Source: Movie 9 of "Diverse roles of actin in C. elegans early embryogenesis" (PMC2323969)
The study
The authors deplete actin, polarity proteins or actin regulators by RNAi in early C. elegans embryos and film live embryos to test what actin does and what controls its organisation.

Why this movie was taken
It is one of a set in which single PAR polarity proteins are depleted, for comparison with an untreated embryo. Here the embryo is par-1(RNAi); PAR-1 is a PAR protein that normally localises to the posterior cortex of the one-cell embryo. The embryo expresses GFP::MOE (green), GFP fused to the F-actin-binding domain of Drosophila Moesin, which marks filamentous actin. Single panel, spinning-disk confocal, 63x objective. By the general methods, each image is a maximum projection of 7 planes, 1 µm apart, at the cortex, taken every 10 s at 25°C; it is not stated that every movie frame is one such time point. No clock, scale bar or anterior/posterior label is visible in the frames supplied.

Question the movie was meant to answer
How is F-actin organised and distributed at the cortex over time when PAR-1 is depleted?

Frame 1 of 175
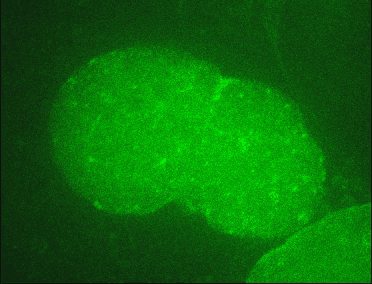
The one-cell C. elegans embryo has a thin actomyosin cortex beneath its plasma membrane, which contracts, flows and builds furrows. In untreated embryos, other work shows that a sperm-derived cue starts cortical flow toward the anterior. Contractile actin then gathers in an anterior cap with PAR-3, PAR-6 and PKC-3, while PAR-2 and the kinase PAR-1 occupy the smoother posterior cortex. A transient pseudocleavage furrow forms near the boundary and relaxes before mitosis; cytokinesis comes later. PAR-1 acts largely downstream, on cytoplasmic asymmetry, so depleting it tests whether it also feeds back on cortical actin.

Here the embryo is already constricted, pinched from two opposite sides into two broad lobes. GFP::MOE marks a short F-actin-rich stretch running inward from one notch, but no continuous actin boundary crosses between the lobes, so the constriction is probably incomplete. It could be pseudocleavage or an early cytokinetic furrow; whether it relaxes or closes will decide. Small F-actin foci dot both lobes, somewhat more noticeably in the one beside the neighbouring embryo, with no sharply bounded cap. That lobe may be anterior, but the high diffuse signal, probably including unbound probe, hides weak cortical differences, so polarity cannot yet be assigned.

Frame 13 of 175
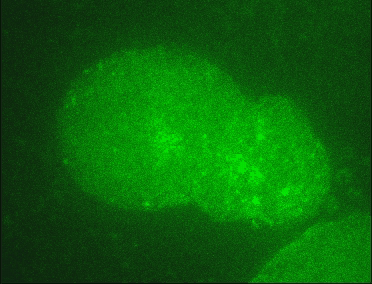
The embryo's cortex is undergoing pulsed actomyosin contraction, so it is ruffling rather than cleaving. Dense GFP::MOE patches assemble at one site, are gone within a few frames and reappear elsewhere, including near the middle of the embryo. Meanwhile the half beside the neighbouring embryo folds into short-lived extra lobes, nearly smooths out and is indented again. Local myosin-driven contraction probably gathers filaments into each patch and pulls the membrane inward before the network disassembles, though myosin is not labelled here.

My earlier option of an early cytokinetic furrow now looks unlikely, because the indentations on one side fade and re-form at shifted positions instead of deepening together.

The other half keeps a rounder outline, and its F-actin foci are now sparse after a brief rise. In untreated embryos the posterior smooths first, so the ruffling half is probably anterior. This suggests that pulsatile contractility and some cortical asymmetry persist despite par-1(RNAi), but a stable cap is not yet visible.

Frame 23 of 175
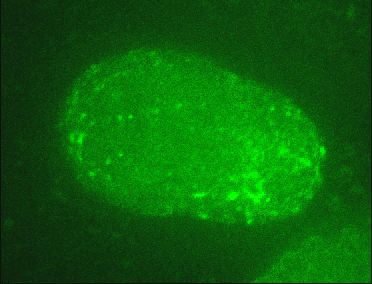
The embryo is releasing its constriction while its cortex keeps pulsing, so the two lobes merge back into a nearly smooth ellipse with only a slight dent on one side. The release is stepwise: the notches become shallower, deepen again as a coarse F-actin mesh spreads across the half beside the neighbouring embryo, then fade. This probably reflects cortical tension rising with each burst of contraction and falling as the network disassembles. An indentation that relaxes without dividing the cell argues further against cytokinesis and fits pseudocleavage or general ruffling.

GFP::MOE patches still come and go, but the strongest repeatedly assemble in the half beside the neighbour, supporting its tentative anterior identity. The opposite pole has regained small foci and short cortical strands, so its earlier sparseness was temporary, while much of the middle has few foci. Par-1(RNAi) has therefore not abolished uneven contractility, but F-actin is not restricted to one end and no sharp cap boundary has formed.

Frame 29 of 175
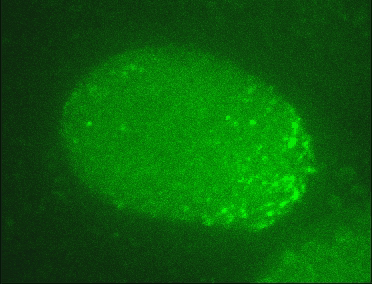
The embryo is becoming more asymmetric as its constriction finishes relaxing: F-actin persists at the pole beside the neighbouring embryo while the opposite pole loses most of its foci and strands. GFP::MOE first marks a dense mesh with a fairly distinct inner edge. This then loosens into finer foci and short strands hugging that pole, so the network is probably remodelling as a contractile pulse subsides. A few patches on the polar flank last several frames, and the pole's outline becomes slightly jagged, suggesting that local contraction or membrane folding continues there while the rest of the outline smooths.

This begins to look like an anterior cap, updating my previous note that F-actin was not concentrated at one end, though its edge is graded again and scattered foci remain elsewhere. Anterior-directed flow could maintain the bias, but I cannot follow foci travelling between poles, so local disassembly at the presumed posterior is equally possible. Either way, par-1(RNAi) has not prevented cortical F-actin asymmetry, provided the depletion is effective.

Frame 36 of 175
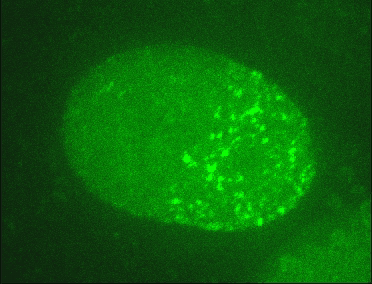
The embryo is extending its presumed anterior F-actin cap toward the middle, while the opposite half becomes almost bare. GFP::MOE foci, earlier crowded at the pole beside the neighbouring embryo, now cover nearly half the cell and end in an uneven border near mid-embryo. The dense polar mesh breaks into scattered foci and short strands as coarser patches build along this inner border.

New foci probably assemble in place: the leading patch appears near the middle, then enlarges over a few frames while hardly moving. Other border patches drift slightly toward the cap's pole even as its edge advances away from it, so anterior-directed flow alone cannot explain this spread. Local polymerisation and turnover extend the cap, probably against a flow that is already running.

The pole's jagged outline has smoothed and no furrow indents the border, suggesting that strong contraction has subsided while actin assembly continues. This strengthens the case that par-1(RNAi) leaves a polarised actin cap intact. The cap stops near mid-embryo, much as it does in this study's untreated embryo.

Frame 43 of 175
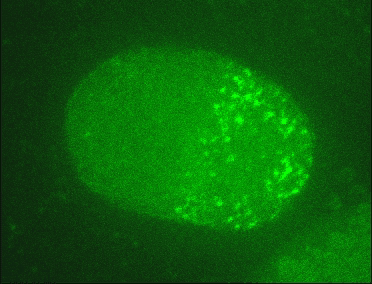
The embryo is holding its F-actin cap in the presumed anterior half while the cap's inner border first retreats and then thins. Border patches that can be followed shift toward the pole beside the neighbouring embryo by roughly 1% of the embryo's length per frame, with a sideways component, while the outline and polar patches barely advance. This converging movement is direct, though brief, evidence of anterior-directed cortical flow, now without the outward growth that offset it earlier.

The coarse border patches then break into smaller foci or fade, and the middle of the cap becomes sparse. GFP::MOE foci remain on both flanks and near the pole, where a denser cluster has just formed beside a slightly flattened outline, probably a new local contraction. The network is therefore still turning over within the cap.

The opposite half loses its last short strands and keeps only occasional foci, whereas this study's untreated embryo retains a small F-actin cluster at its posterior pole while its cap is present. That difference, between single embryos, could mean that PAR-1 helps keep posterior-pole actin. Cortical flow and a strong anterior bias nevertheless persist in par-1(RNAi), consistent with PAR-1 acting mainly downstream. No furrow marks the border yet.

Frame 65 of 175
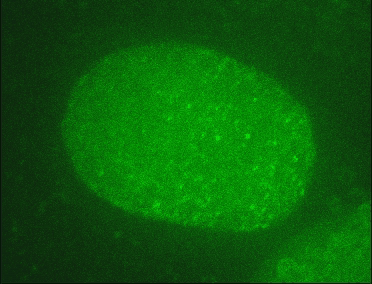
The embryo is dismantling its F-actin cap. The foci first crowd back toward the presumed anterior pole, then repopulate the cap's mid-embryo border, thin from the middle of the cap outward and mostly disappear, last from the flanks and pole. Only fine, dim GFP::MOE specks now remain, reaching well beyond the former border, so asymmetry is weak. The diffuse signal changes little, so bleaching is unlikely to explain the loss; filaments have probably depolymerised and released the probe.

In other C. elegans embryos, cortical puncta mark polarity maintenance, and this study's untreated embryo also clears its cortex just before cytokinesis, so this embryo is probably in mitosis. That revises my reading of the late polar cluster: it was probably part of this punctate phase rather than a new contraction.

A bright F-actin rod also appears at the bare pole, lengthens along its edge, swings inward across the cortex, shortens to a spot and vanishes, all within about eight frames. It moves by up to roughly a tenth of the embryo's length per frame along one continuous path, so it is probably a motile actin comet like those filmed in other embryos of this strain, pushed by local polymerisation. No furrow is visible yet.

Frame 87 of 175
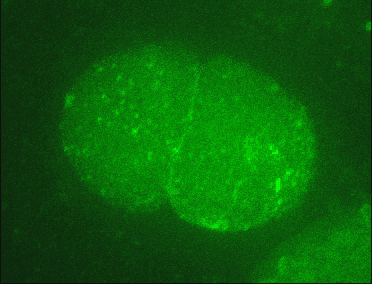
The embryo completes its first cytokinesis, bearing out the suspected mitosis. GFP::MOE first marks a loose F-actin band across mid-embryo. A notch then deepens faster on one flank than the other, and the band resolves into a continuous thin line between two daughters. Ring contraction, presumably myosin-driven, probably gathers and aligns these filaments; uneven ingression is also normal in other C. elegans embryos. This furrow persists, unlike the earlier constriction, supporting the pseudocleavage or ruffling reading.

As the furrow closes, a bright F-actin rod travels through the presumed anterior daughter from its outer flank toward the new contact over about five frames, probably another motile comet. The line later dims and bends toward the presumed posterior daughter, probably as ring actin disassembles and the cells press unequally on each other. Discrete cortical foci return first in that daughter, while the presumed anterior cell shows only a brief haze near its pole before coarser patches appear there and on its flank. Each daughter is therefore rebuilding its cortex after division.

The presumed anterior daughter covers only about 1.1 times its sister's projected area, against about twice in this study's untreated embryo. Reduced size asymmetry is known in par-1 embryos, so this is a first sign that depletion worked, although a projection cannot establish volumes.

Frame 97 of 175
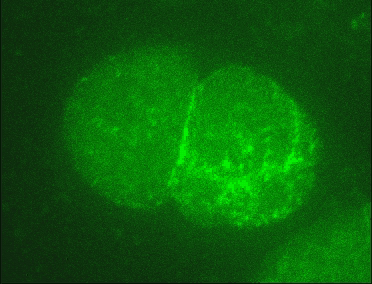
The presumed anterior daughter has resumed strong, pulsed cortical contraction while its sister's cortex quiets. GFP::MOE patches clear, gather beside a flattened flank, break into a loose mesh, clear again, form an oblique streak as another flank flattens, and largely disperse. A much denser F-actin band then spans the cell from the cell-cell contact toward its polar flank, with a curved, fold-like line near the pole. The network has now peaked about every three to four frames, and its shifting sites resemble one-cell ruffling, so myosin-driven bursts are likely. This rhythm argues against an early second cleavage furrow, which should persist at one site.

The interface straightens and becomes a brighter, continuous F-actin line, so its earlier dimming was not lasting disassembly. Both cells probably rebuild cortex there, perhaps with adhesion and tension.

In the presumed posterior daughter, foci become sparser and dimmer. Cortical activity is therefore unequal between sisters despite par-1(RNAi). In this study's untreated embryo the anterior daughter stays comparatively smooth at the matching stage, so this strong pulsing may differ from normal, though one embryo of each cannot show that PAR-1 loss causes it.

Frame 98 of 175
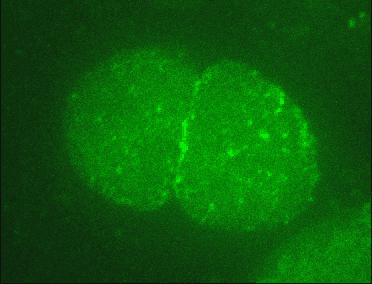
The presumed anterior daughter has ended its contractile burst and relaxed: the dense F-actin band and the curved fold near its pole are gone, and the cell is undivided with a fuller outline. This makes an early second cleavage furrow unlikely and favours pulsed contraction, in which the network probably loses myosin-driven tension and its filaments disassemble. GFP::MOE now marks only scattered compact foci, some perhaps remnants of the network, plus a short curved streak beside a small dent on the polar flank, probably a local residual or new infolding.

The cell-cell interface is patchier, with F-actin strong near its middle but weak toward both ends, so junctional actin is also being remodelled. The posterior sister still has only sparse foci, so the difference between sisters has narrowed sharply and follows the pulse cycle rather than being constant. Earlier bursts in this cell also cleared within about a frame, so fast network turnover explains the abrupt change. At this sampling, the time it takes can only be bounded by the frame interval.

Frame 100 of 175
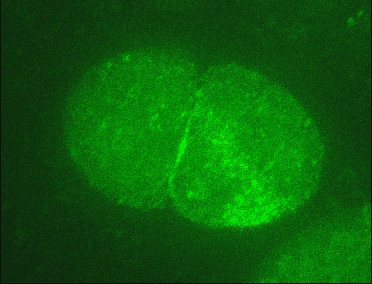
The presumed anterior daughter clears its cortex and then rapidly builds a broad new F-actin mesh, probably its next contractile pulse. Its compact foci and the streak at the polar dent first nearly vanish as the outline smooths. A loose GFP::MOE band then appears obliquely across the cell, from near the cell-cell contact to the flank facing the neighbouring embryo, where it is densest. Only about three frames separate it from the last dense band, the same spacing as the bursts before, so the cell is probably repeating one cycle of assembly, contraction and disassembly.

Foci, clearing, then a loose band is also the order seen before the first cleavage, but no notch has formed, the band crosses a cell that has just pulsed elsewhere, and its position shifts from one burst to the next. A persistent, narrowing band would be needed to indicate second cytokinesis.

The sister keeps small foci but builds no band, so its cortex is not following the same rhythm. The contact retains a bright F-actin core, fading toward one end.

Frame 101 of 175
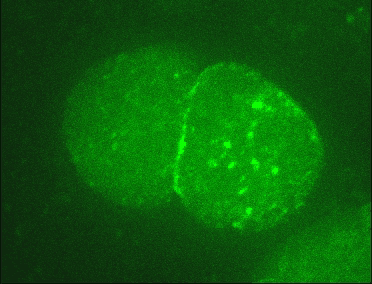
The presumed anterior daughter dismantles its broad F-actin mesh without building a furrow, as it has after each earlier contractile pulse. The oblique GFP::MOE band, including its dense part facing the neighbouring embryo, has gone. About ten compact foci now sit in the middle of the cell and near its flanks, with finer ones along a slightly flattened polar flank. Mesh giving way to foci also occurred just before, which suggests that filaments condense into asters or clumps as the network contracts and turns over. Fresh assembly after disassembly is equally possible, since no focus can be traced back to the band.

F-actin now lines more of the cell-cell contact, which bows toward the sister, perhaps because tension is higher in the anterior cell. Wild-type contacts bulge the same way later in the two-cell stage, when higher cortical tension raises the anterior cell's pressure (PMC3254656). The sister keeps only a few dim foci, so the cortical difference has widened again.

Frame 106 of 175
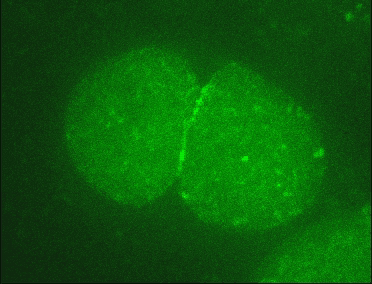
The presumed anterior daughter runs through another full contractile cycle, which further supports pulsing. Its GFP::MOE foci thin out, a loose F-actin mesh starts on the flank facing the neighbouring embryo and spreads across much of the cell, then the mesh resolves into scattered foci and these mostly vanish. The mesh peaks about four frames after the last one, roughly 40 s if intervals are 10 s, close to the three to four frames of earlier cycles. In the C. elegans zygote, an oscillator of active RhoA sets pulsed myosin foci (PMC5354522), so a similar driver is plausible here; neither molecule is labelled.

Early on, several foci shift together toward the pole in one frame, by about a twentieth of the embryo's length, while the cell stays in place. This suggests a brief burst of anterior-directed cortical flow as the network contracts.

The cell-cell contact bows toward the sister when the mesh peaks, then straightens and shortens as it clears, probably because contraction raises tension and pressure in the anterior cell. The sister keeps only dim foci, so unequal contractility persists.

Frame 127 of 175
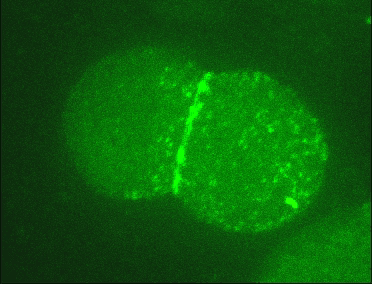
The presumed posterior daughter polarises its own cortex. Its dim, scattered GFP::MOE foci disappear from the outer half, while brighter ones build up in a zone beside the cell-cell contact, first near one end and then along its length. Wild-type P1 also gathers cortical actin anteriorly, and this study's untreated embryo does so before P1 divides. This supports the axis I assigned and suggests that par-1(RNAi) leaves a second round of actin polarity intact. Anterior flow or local assembly could produce it; I cannot track individual foci.

The anterior daughter first completes another strong mesh-to-foci pulse, about four frames after the last, then a weaker one, before pulsing subsides. Its coarse foci then fade, and many small ones appear across a rounder cell, later thinning centrally and persisting toward the pole and flanks. The same pattern preceded first mitosis, so second mitosis may be near. A bright F-actin rod at the polar flank, which indents nothing, is probably another comet.

The F-actin-rich part of the contact lengthens and brightens markedly as the notches beside it grow shallower, although the cells' neck widens by only about a tenth. The sisters probably adhere more closely as pulsing subsides, with junctional actin building up faster than the contact itself grows.

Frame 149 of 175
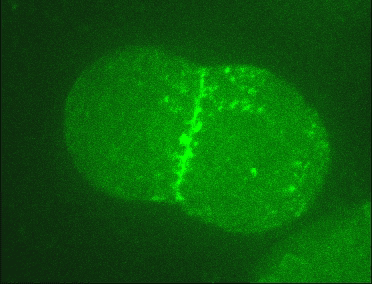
The two daughters are clearing most cortical F-actin as they probably approach or enter second mitosis. In the presumed anterior daughter, fine GFP::MOE puncta disappear first from the middle, then thin along the pole and flanks, while coarser foci persist near one end of the cell-cell contact. This resembles the clearing before first cleavage, but neither daughter has formed a furrow.

The presumed posterior daughter keeps its outer half nearly bare and its foci beside the contact until they too thin late on. Its actin polarity therefore persists for much of the interval despite par-1(RNAi).

A bright F-actin rod travels a looping path through the middle of the anterior daughter for more than ten frames: it moves inward from near the flank, dims and shortens, brightens again as it turns, then heads back toward the pole and fades. It advances by a few percent of the embryo's length per frame without denting any surface. This continuous movement makes a motile comet, pushed by local polymerisation, much more likely than local contraction. A separate short rod follows late in the interval.

The contact changes from a smooth line to a knobbly one with short lateral extensions. Actin there is probably being remodelled, perhaps into small protrusions or folds, though a tilted contact could look similar.

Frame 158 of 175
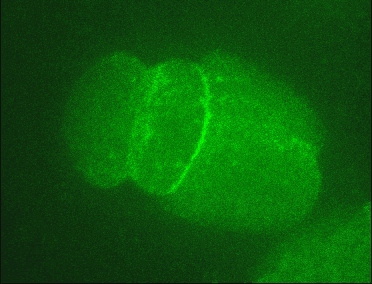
Both daughters are now starting second cytokinesis, confirming that the clearing preceded mitosis. As the last puncta and the rod disappear, the presumed posterior cell builds a loose GFP::MOE band parallel to the cell-cell contact. Notches then deepen at both ends of the band and it narrows, as in the first cleavage, though no continuous line crosses yet. The anterior daughter assembles a fainter band from the contact toward its pole, where a dent forms last.

The two furrows lie roughly at right angles, implying a spindle along the long axis in the posterior cell and a transverse one in the anterior cell, as in wild type, which supports the assigned axis. Wild-type AB divides about two minutes before P1, but here the posterior cell furrows at the same time or slightly ahead. Lost asynchrony is known in par-1 mutants, so this is the best evidence yet that depletion worked.

The contact sheds its knobs, smooths and now bows toward the anterior daughter, probably because the posterior furrow raises pressure behind it.

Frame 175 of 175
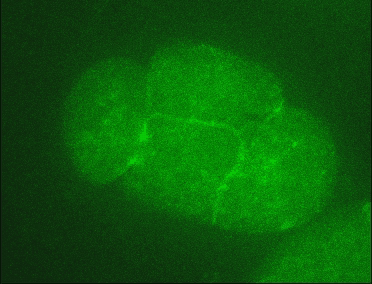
The embryo completes second cytokinesis and rearranges into four cells. The anterior furrow advances from the pole until a continuous GFP::MOE line meets the old contact, which has sharpened into a cusp there, probably pulled by the furrow as well as pushed by posterior pressure. The posterior band also becomes a sharper boundary, but more unevenly. My earlier "slightly ahead" posterior timing therefore applies only to onset; overall, the divisions are nearly synchronous.

One anterior daughter then slides posteriorly along the inner posterior daughter until it abuts the outermost posterior cell. The resulting staggered rhombus resembles wild type, where anaphase spindle skewing and eggshell confinement produce this shift, so the arrangement appears to survive par-1(RNAi).

Contacts thin and become patchy as F-actin remodels. Bright clumps persist along the posterior sisters' boundary, possibly ring remnants. Coarse cortical foci return mainly in the anterior-most and posterior-most cells, so actin recovery is again unequal between sisters, though normality still requires the untreated comparison.

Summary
The embryo's actomyosin cortex contracts in pulses, polarises, clears and builds division furrows, repeating much of this sequence in the daughters. Times assume 10 s per frame, which is unconfirmed. In frames 1–29 (0–5 min), the one-cell embryo ruffled and released a transient constriction. GFP::MOE-marked F-actin then formed a presumed anterior cap, nearly half the cell by frame 36 (about 6 min), extending by local assembly while border patches drifted toward its pole. The cap dispersed by frame 65 (11 min), and a continuous boundary separated two nearly equal daughters by about frame 80 (13 min). The presumed anterior daughter then cycled between actin meshes and foci (frames 87–108, 14–18 min) while its sister stayed quieter. By frame 127 (21 min), the sister had concentrated foci beside the contact. Both daughters cleared their cortices by frame 149 (25 min), furrowed nearly together from about frames 155–158 (26 min), and gave a staggered four-cell embryo by frame 175 (29 min).

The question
This movie answers the question largely, for one embryo. After par-1(RNAi), cortical F-actin remains dynamic and becomes strongly asymmetric: an anterior cap of foci is clearest at frame 36, persists at frame 43 and disperses by frame 65. The cap ends near mid-embryo, as in this study's untreated movie, while the par-2(RNAi) movie shows foci around the whole cortex. F-actin later forms the cytokinetic band and boundary, pulsed meshes in one daughter and foci beside the contact in the other. PAR-1 therefore seems unnecessary for establishing anterior actin asymmetry. Two features differ from the untreated embryo: the posterior pole lacks its small F-actin cluster, and the anterior daughter pulses strongly. Near-equal daughters (projected areas about 1.1 to 1, against 2 to 1) and the lost division delay suggest that depletion worked, but it is unmeasured, the axis is inferred, single embryos are compared, and the onset of polarisation may have been missed.

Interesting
1. The presumed anterior daughter pulses about every three to four frames, roughly 35 s, while its sister stays quiet (frames 87–108); the untreated anterior daughter shows no such rhythm. PAR-1 loss might leave RhoA more active there, or this embryo may simply be more contractile. I am confident of the pulsing, not of its cause. Image RhoA and myosin reporters at 1–2 s intervals in several control and par-1 embryos.

2. The second divisions are nearly synchronous, yet their furrows are roughly perpendicular (frames 155–175). In the untreated movie the posterior cell furrows about 20 frames after the anterior one. PAR-1 loss may disrupt size and cell-cycle asymmetry, as known in mutants, while sparing spindle orientation. I am confident of the timing, moderately of the cause. Time nuclear envelope breakdown and track spindles with histone and tubulin markers, and measure PAR-1 depletion in the same embryos.

3. Bright F-actin rods travel continuous, curving paths around mitosis (frames 47–54, 75–79 and 132–145), like the comets filmed in other embryos of this strain. They appear in both the cap-free half of the zygote and the anterior daughter, so comets do not need PAR-1 or an actin-rich cortex. I am confident that they move; what they push is unknown. Image faster with a membrane marker, and deplete Arp2/3.

